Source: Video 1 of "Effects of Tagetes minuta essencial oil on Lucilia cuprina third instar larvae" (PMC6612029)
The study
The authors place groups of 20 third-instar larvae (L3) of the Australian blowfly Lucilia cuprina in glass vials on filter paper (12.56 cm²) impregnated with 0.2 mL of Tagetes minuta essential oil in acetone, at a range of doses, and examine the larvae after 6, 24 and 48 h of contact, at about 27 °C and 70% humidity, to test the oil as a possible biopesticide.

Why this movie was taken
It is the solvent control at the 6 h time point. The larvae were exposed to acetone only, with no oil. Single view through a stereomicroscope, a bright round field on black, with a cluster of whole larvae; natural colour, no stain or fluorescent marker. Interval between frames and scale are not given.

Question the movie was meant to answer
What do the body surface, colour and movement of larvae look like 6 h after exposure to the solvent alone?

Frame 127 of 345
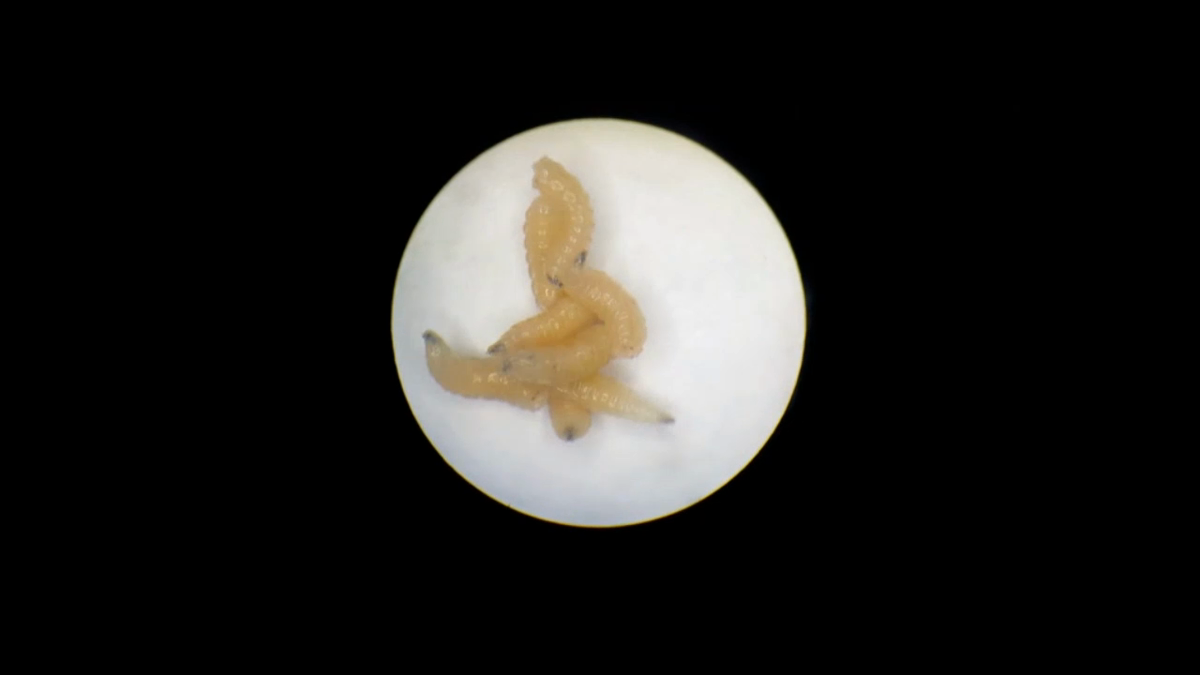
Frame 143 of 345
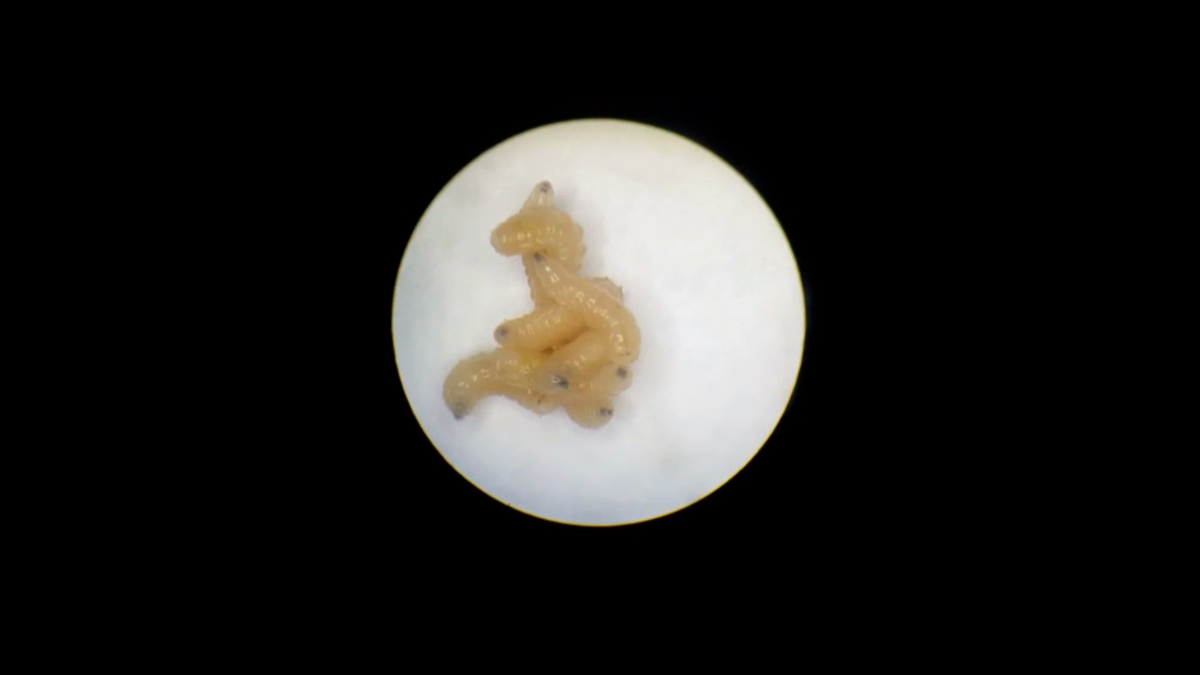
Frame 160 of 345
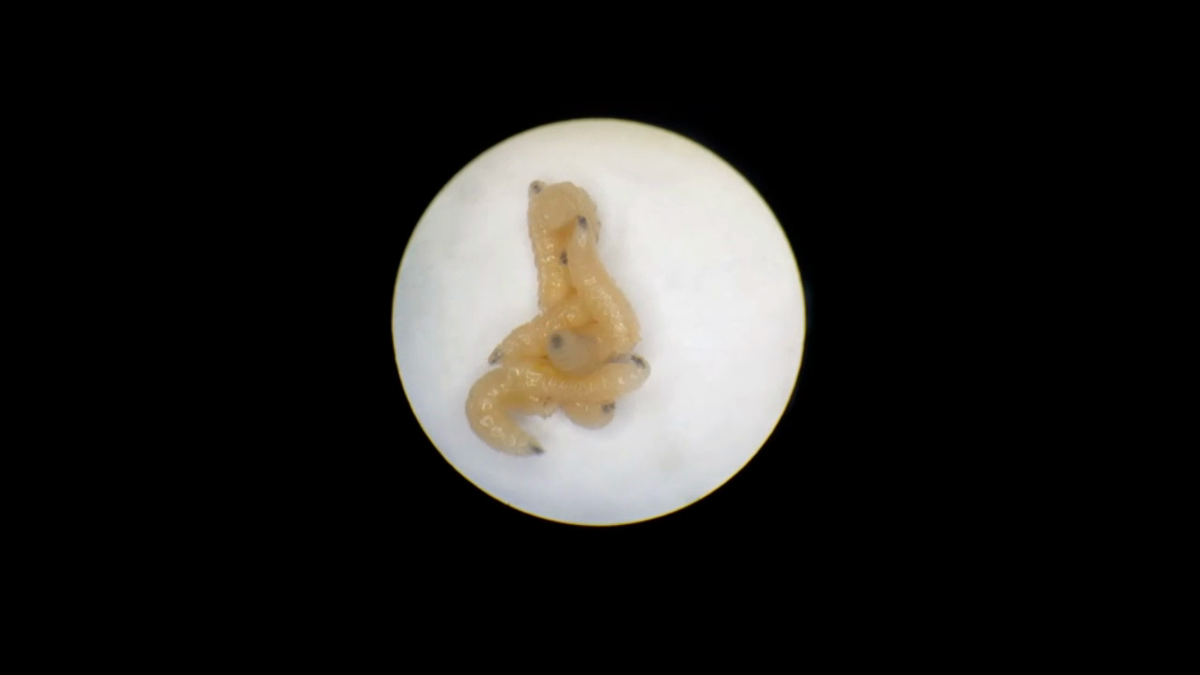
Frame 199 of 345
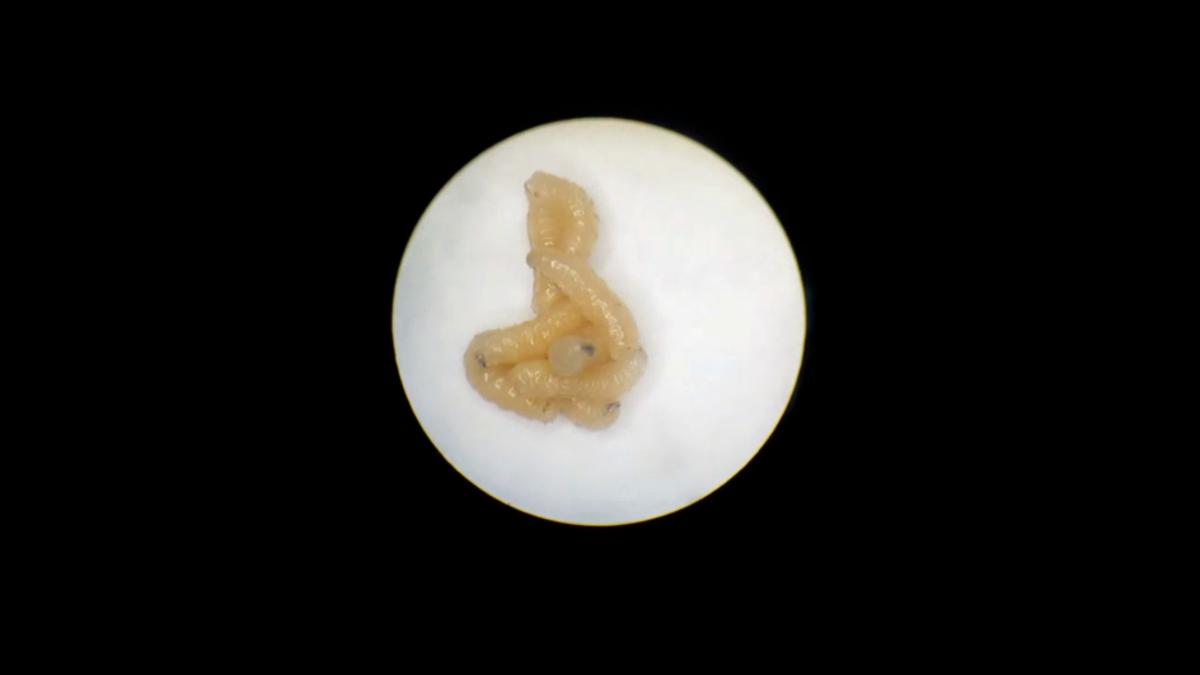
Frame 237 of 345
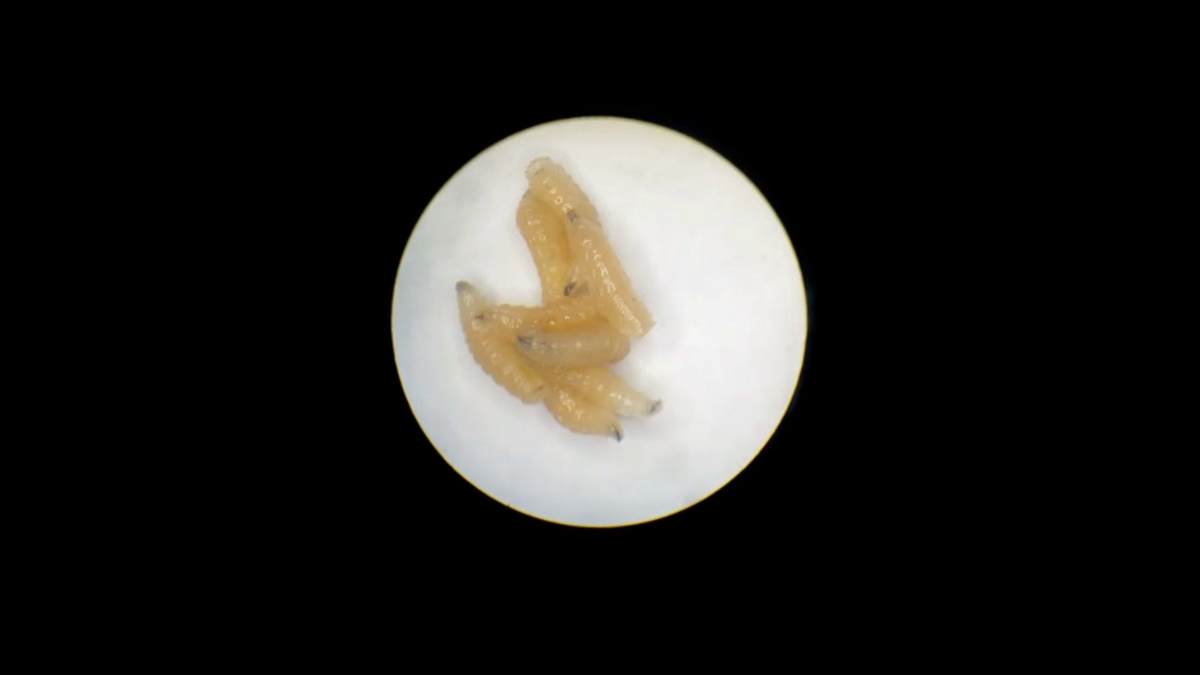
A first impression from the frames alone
The middle larva appears to repeat a stereotyped three-step head cycle about every 30 stored frames. Seen: the sampled poses recur in the same order. The larva is extended toward the edge larva at 148, 177, 207 and 236. It is blunt on that side with the mouthparts seen as a single dark dot at 158, 187 and 217. It is a clear bulb with hooks pointing the opposite way at 168, 197 and 227. Frames 128 and 138 roughly fit as an earlier cycle. Close frame pairs (197/199, 236/237) change little, which argues against a much faster rhythm. The notes describe repeated casting but not a regular period. Inference: a rhythmic motor programme with a fixed left-right order may drive searching while the rear is held, rather than independent random casts. Caution: this was read by eye from samples about 10 frames apart, so aliasing is possible, and real time is unknown.

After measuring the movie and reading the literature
A trapped maggot repeats head stretches on a beat
In one pile of blowfly maggots, two of the three maggots tracked stretched and pulled back their fronts about every 29 video frames for some five cycles; this is probably the ordinary crawling rhythm played out on the spot, but the cause was not tested.

Blowfly maggots crawl by waves of contraction: hooks reach forward, grip, and the body is drawn up. In this solvent-control movie several larvae lie crossed in a pile. The first reader suspected that the middle larva repeats a head cycle every 30 frames, having sampled every tenth.

What is weak comes first. The middle larva's period rests on hand reading; my one automatic signal for it failed (p=0.50). There is one pile. Two of three tracked larvae share the beat, and none of five other movies shows it, although they offer little chance to.

Reading the hooks every second frame shows that the period is not an aliasing effect. Five leftward stretches fall at 123, 155, 181, 209 and 239. Horizontal autocorrelation is 0.81 at lag 30 and 0.79 at lag 58 (p=0.0002, for a stretch chosen by eye). The first event could equally be 129.

The first reader's form of the claim is too strong. Vertical position does not repeat, so the path is not stereotyped. The dark-dot pose lies on both legs, so this is a swing between two ends, not three ordered steps. The period is absent for this larva in frames 1-97, and is lost once it turns upward, about 267-275.

The larva beneath supports the rhythm independently. An automatic right-edge measure in every frame gives 29 frames (p=0.001), and it stretches as the middle larva stretches the other way. The edge larva does not share the beat, which argues against stage shaking. Repeated pictures up to frame 201 cannot explain a cycle that continues afterwards.

Are the two coupled? Phases agree over five events, but independent oscillators of similar period do as well in 19% of simulations. Coupling, or a simple push, is untested.

The likeliest account is crawling effort with the rear blocked, about 55%. It is inferred: body waves were not traced, the rear was not released, and the frame rate is unknown. If playback is near 30 frames per second, the cycle is about one second, close to the 1.1 Hz crawling rhythm of Drosophila larvae and faster than their 0.3 Hz head bending; a later study gives 1.4 and 0.4 Hz. Against it, a free larva in mmc4 showed no steady period.

The source paper, which lists no figures, says only 'normal motility'. Synchronised larvae are known in feeding clusters. What is left as new is only the setting: two Lucilia larvae held in a pile. A test would film crossed pairs at known frame rate, then separate them.

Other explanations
1. Lateral head-sweep oscillator (continuous casting, PMC5117870). For: M's main motion is a left-right reversal. Against: about 0.3 Hz there, needing about 9 frames/s playback; R shows mainly extension. About 25%.
2. Mechanical or touch coupling of M and R, as an added factor, not exclusive. For: coherence 0.90 over 5 events, mean lag about 3 frames, bodies cross. Against: independent oscillators of similar period give such coherence in 19% of simulations; adding near-zero lag gives 3.7% but that was chosen after seeing the data. The first M event is ambiguous (123 or 129) and the simulation was not rerun with 129. About 25%. A push from M moving R passively is included here and untested.
3. Aliasing, repeated pictures or stage shaking. Against: 2-frame sampling, every-frame R measure, continuation past 201, L not sharing it. Under 3%.
4. Chance run of independent casts, or selected stretch. For: one stretch chosen by eye, period absent in 1-97 for M and after about 270. Against: AR(1) p=0.0002 (M, hand) and 0.001 (R, automatic). About 10%.
5. Feeding-type rhythm. Against: whole front moves, no food seen. About 7%.

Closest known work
Nearest: PMC5117870 (opened by passages). Drosophila larvae show a continuous lateral anterior oscillation near 0.3 Hz and peristalsis near 1.1 Hz, apparently decoupled. Same: rhythmic rather than random head motion. Left as new: only the setting, two Lucilia larvae held in one pile.
PMC13480992 (opened by passages): Drosophila crawling about 1.4 Hz, bending about 0.4 Hz, bending modulated by stride phase. Differs: free larvae, collisions removed.
PMC12003498 (opened by passages): fly larvae synchronise movement in feeding clusters in semi-liquid food. Same: neighbours in step. Differs: aligned and feeding; here crossed, on a bare surface, 2 animals.
PMC6636753 (opened, search terms gave no match): not informative here.
Search only, not opened: PMC3616270, PMC4529123 (larval crawling and feeding pattern generators), PMC5809460 (blowfly larval aggregation).
Six searches found no report of this rhythm in Lucilia larvae; non-open papers were out of reach.

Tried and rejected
Automatic M clear-front centroid: did not follow the hand track, no significant peak (p=0.50). Dark blobs for R: miss its hooks (median 52 px). Tile autocorrelation: insensitive, no conclusion. Free-larva length in mmc4: noisy, irregular. Fixed three-step loop: rejected, since y does not repeat and the dot occurs on both legs. Tight M-R coupling: not established (19%).

